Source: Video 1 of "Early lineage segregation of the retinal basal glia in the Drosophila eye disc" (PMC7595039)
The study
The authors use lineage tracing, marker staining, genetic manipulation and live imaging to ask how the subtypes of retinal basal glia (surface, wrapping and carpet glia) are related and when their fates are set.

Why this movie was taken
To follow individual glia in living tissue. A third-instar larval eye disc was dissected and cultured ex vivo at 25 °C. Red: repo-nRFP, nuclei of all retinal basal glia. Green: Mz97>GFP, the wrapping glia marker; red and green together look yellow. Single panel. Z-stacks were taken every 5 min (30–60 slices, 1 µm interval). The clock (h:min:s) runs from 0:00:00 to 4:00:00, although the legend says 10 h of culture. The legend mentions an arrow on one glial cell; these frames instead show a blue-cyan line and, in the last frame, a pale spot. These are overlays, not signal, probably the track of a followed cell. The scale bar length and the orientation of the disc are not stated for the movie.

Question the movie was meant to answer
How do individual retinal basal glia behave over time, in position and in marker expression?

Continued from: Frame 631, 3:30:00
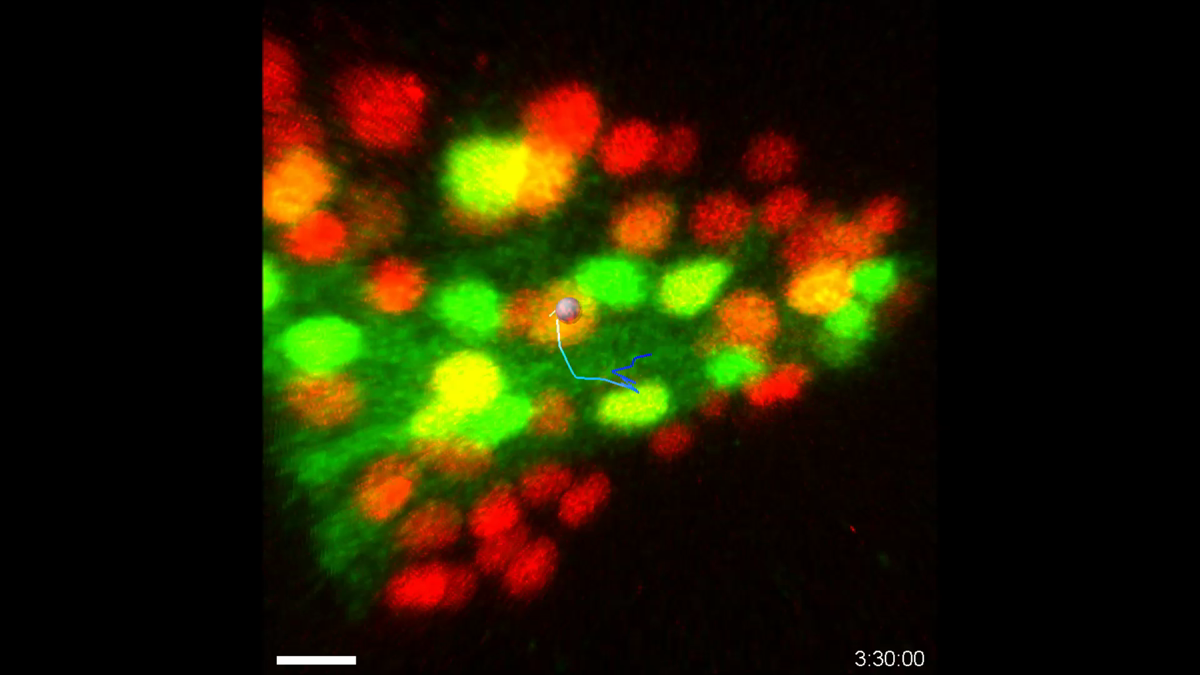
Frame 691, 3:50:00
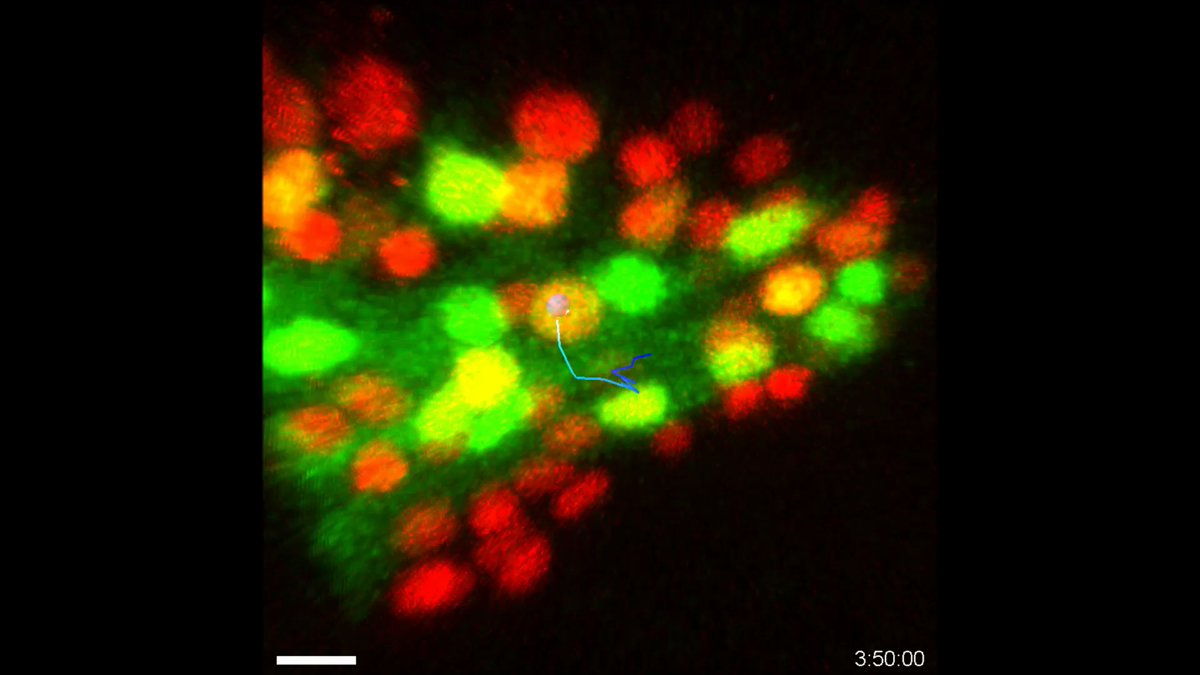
The followed cell keeps gaining Mz97 and is now plainly double-positive. Its nucleus barely moved, but its strongly Mz97-positive neighbour slid about a third of a diameter toward the narrow end, leaving most of it exposed. Mz97 signal remains across the whole round nucleus, nearly twice as bright as the surrounding tissue, while Repo has not changed. About an hour ago the same nucleus was hardly brighter than its surroundings, so the rise is slow enough for GFP to accumulate, as expected for a cell starting the wrapping program. Wrapping-glia processes above or below could still contribute a little. In other cultured eye discs, Mz97-positive cells were also seen to arise in place from Repo-positive glia (PMC5042436).

Wrapping glia remain mobile. An elongated Mz97-positive nucleus probably travelled more than one length toward the narrow end and upper flank within ten minutes, then almost stopped beside Repo-rich nuclei, suggesting traction in bursts. Near the narrow end, a Repo-rich, intermediate-Mz97 nucleus slid across a Mz97-dominant one, and their double-positive appearance is probably summed signal.

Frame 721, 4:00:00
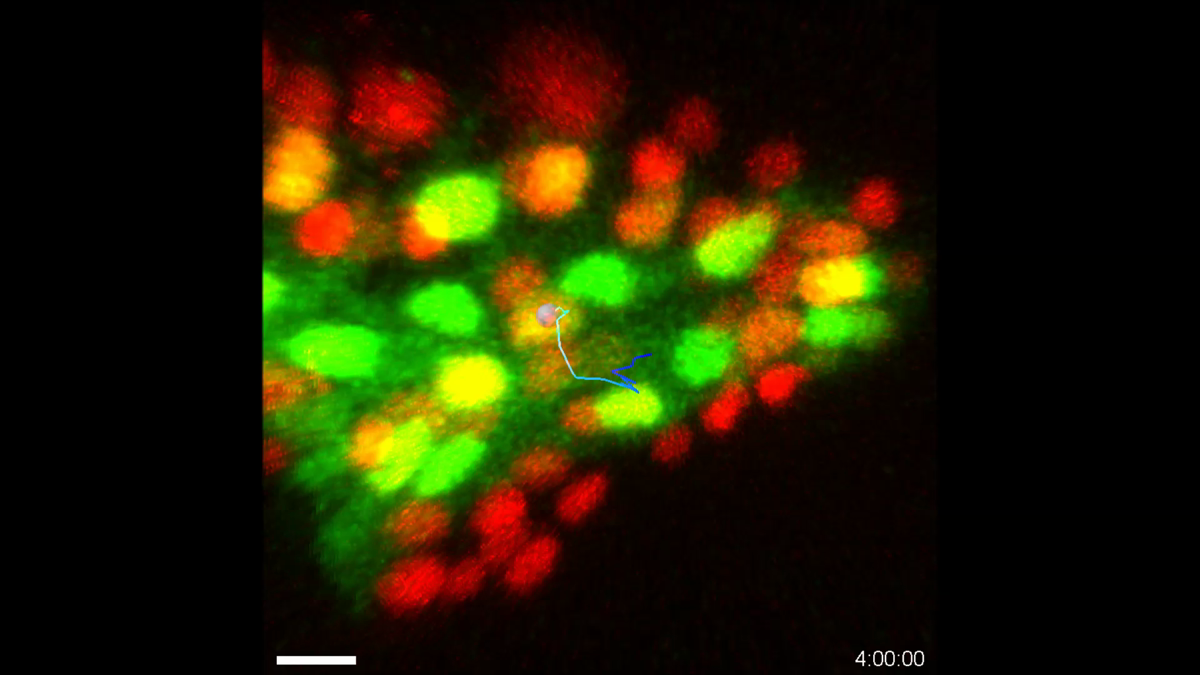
The followed cell keeps its Mz97 signal, strengthening the case that it has begun expressing the wrapping-glia marker. Its nucleus moved about a third of a diameter toward the broad end and remains double-positive, although other nuclei now overlap its edges. Processes above or below could contribute, and the marker alone does not show completed differentiation. It is not alone: the Repo-bright cell near the upper flank, again standing clear, still carries about three times its starting Mz97, and the cell just inside it has become strongly positive.

The interior cluster has come apart. Two Mz97-positive nuclei apparently slid about one diameter toward the lower flank and broad end, while the bright nucleus above them barely moved and, now alone, is still strong for both markers, so it probably carries both itself. Near the narrow end, a mixed body split into a Mz97-dominant and a Repo-richer nucleus, so there superposition was real. At the upper flank, a wrapping-glia nucleus left one neighbour and now overlaps a Repo-rich nucleus.

A large, compact Mz97-poor Repo nucleus there has been replaced within ten minutes by a body about 1.4 times as wide and half as bright. Nuclear-envelope breakdown before division would spread nRFP in this way, as in the earlier probable division; a depth change is not excluded.

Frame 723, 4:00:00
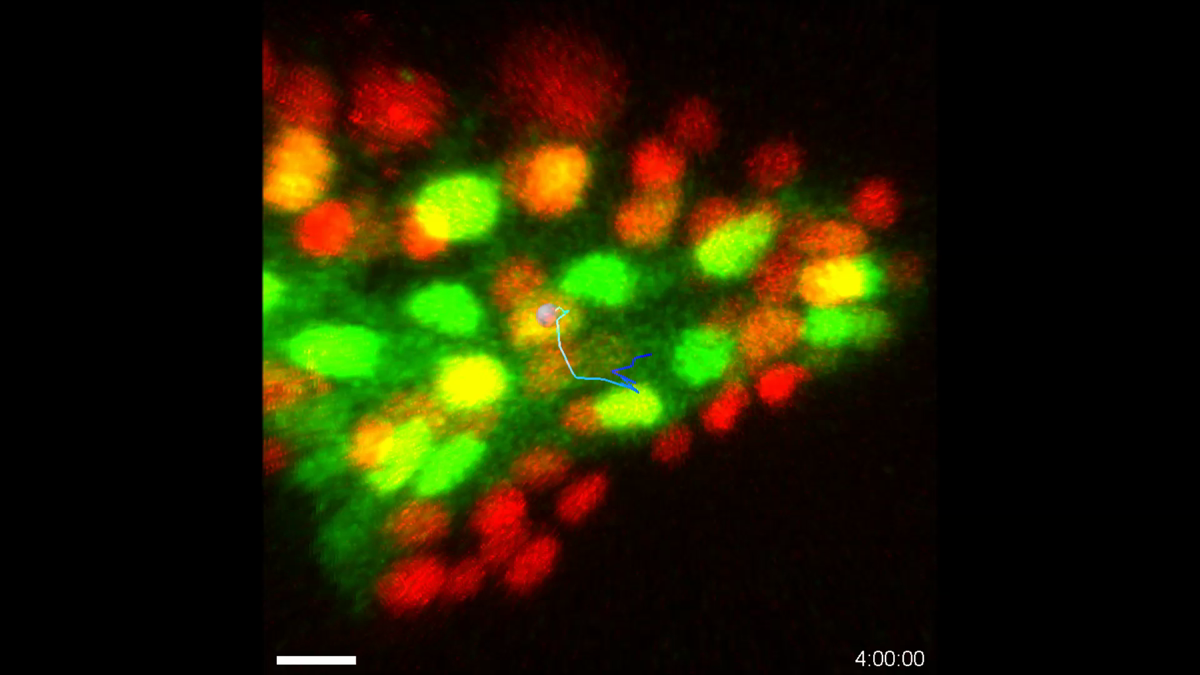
The glia did not change here: the clock still reads 4:00:00 and every nucleus holds its place and marker state, so this is the same time point held at the end of the movie. It says nothing about whether the cells have stopped moving.

It does confirm the end state. The followed nucleus is double-positive, and its completed track, which covers the time since 1:10:00, ends less than two nuclear diameters from where it began, so nearly three hours of reversals, one larger step and a turn gave little net travel. Its Mz97 gain, most of it since about 2:50:00, therefore came while it shifted locally among wrapping glia, not after a long migration. Contact with photoreceptor axons could have triggered the gain, as known from other work (PMC6449730), but axons are unlabelled here. GFP from overlying processes could add to the signal, though it would have to cover the nucleus evenly.

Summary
Retinal basal glia move beneath the photoreceptors. From other work, they enter through the optic stalk, and those that meet photoreceptor axons become wrapping glia (PMC6449730). At 0:00:00 the population is already mixed, with Mz97-positive wrapping glia in the interior and mostly Mz97-poor nuclei along the flanks. Over four hours the glia exchange neighbours continually, and several move in opposite directions past nearly stationary cells. This fits traction on individual cells or nuclei, although tissue drift, mainly in the first half hour, and depth changes contribute. By 0:50:00 the large interior Mz97 mass has separated into several cells, and many mixed signals prove to be overlap. Beneath this traffic Mz97 rises slowly: a Repo-bright cell near the upper flank gains about threefold between 0:00:00 and 4:00:00, and the weakly positive cell inside it becomes strongly positive, while Mz97-poor flank nuclei away from wrapping glia stay dark. The followed cell, marked from 1:10:00, shuttles beside wrapping glia until about 2:40:00, steps toward the broad end by 2:50:00, then turns toward the upper flank. Its Mz97 signal matches the surrounding tissue at first, is barely above it at 2:50:00, clearly above it by 3:20:00, and nearly twice as bright by 3:50:00, at steady Repo. A Mz97-poor cell on the lower side probably divides around 1:00:00.

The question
The movie answers both parts for a few cells. On position, individual glia shift, pause and reverse, and the followed cell ends less than two nuclear diameters from where its track began. On marker expression, the followed cell gains Mz97 over about an hour while Repo is unchanged, and the signal covers the whole nucleus away from its neighbours, so a Repo-positive, Mz97-poor glial cell can start the wrapping marker without long migration. This agrees with earlier cultures in which Mz97-positive cells arose in place from Repo-positive glia (PMC5042436). Other cells that begin weakly positive also brighten, so marker gain is gradual and not confined to one cell. Limits remain: signal from different depths is superposed, and overlying wrapping-glia processes could add some. The frames stop at 4:00:00, so later fate is unknown, and Repo alone does not show that the cell began as surface glia.

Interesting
First, some wrapping-glia nuclei travel a diameter or more within ten minutes while neighbours stay put. They could be hauled along axons or within stretched cells; in other cultures Mz97-positive nuclei moved up and down along axons (PMC5042436). Confidence in the movement is moderate, because identities are inferred between time points, and in the mechanism low. Membrane and axon labels with faster imaging, then disruption of dynein or myosin, would test it.

Second, several strongly Mz97-positive cells show only weak Repo signal at 2:00:00 and 4:00:00, even when the Repo channel is viewed alone, so bright GFP is not simply hiding it. Repo in the followed cell and in a flank cell did not fade, so bleaching is unlikely. Mature wrapping glia may have lower repo-driver output, or their nuclei may lie deeper. Confidence is low to moderate; Repo antibody staining would help.

Third, two compact, bright Mz97-poor nuclei each turned within ten minutes into a much broader, dimmer body, on the lower side at 1:00:00 and at the upper flank at 4:00:00. nRFP released by nuclear-envelope breakdown would look like this, and two smaller nuclei flanked the first site by 1:10:00 to 1:20:00. Confidence is moderate for the first and low for the second. A still larger Repo body at the lower flank from 0:10:00 to 0:30:00 could instead be a carpet-glia nucleus or stacked nuclei. Phospho-histone H3, a carpet-glia marker and DNA content would distinguish these.

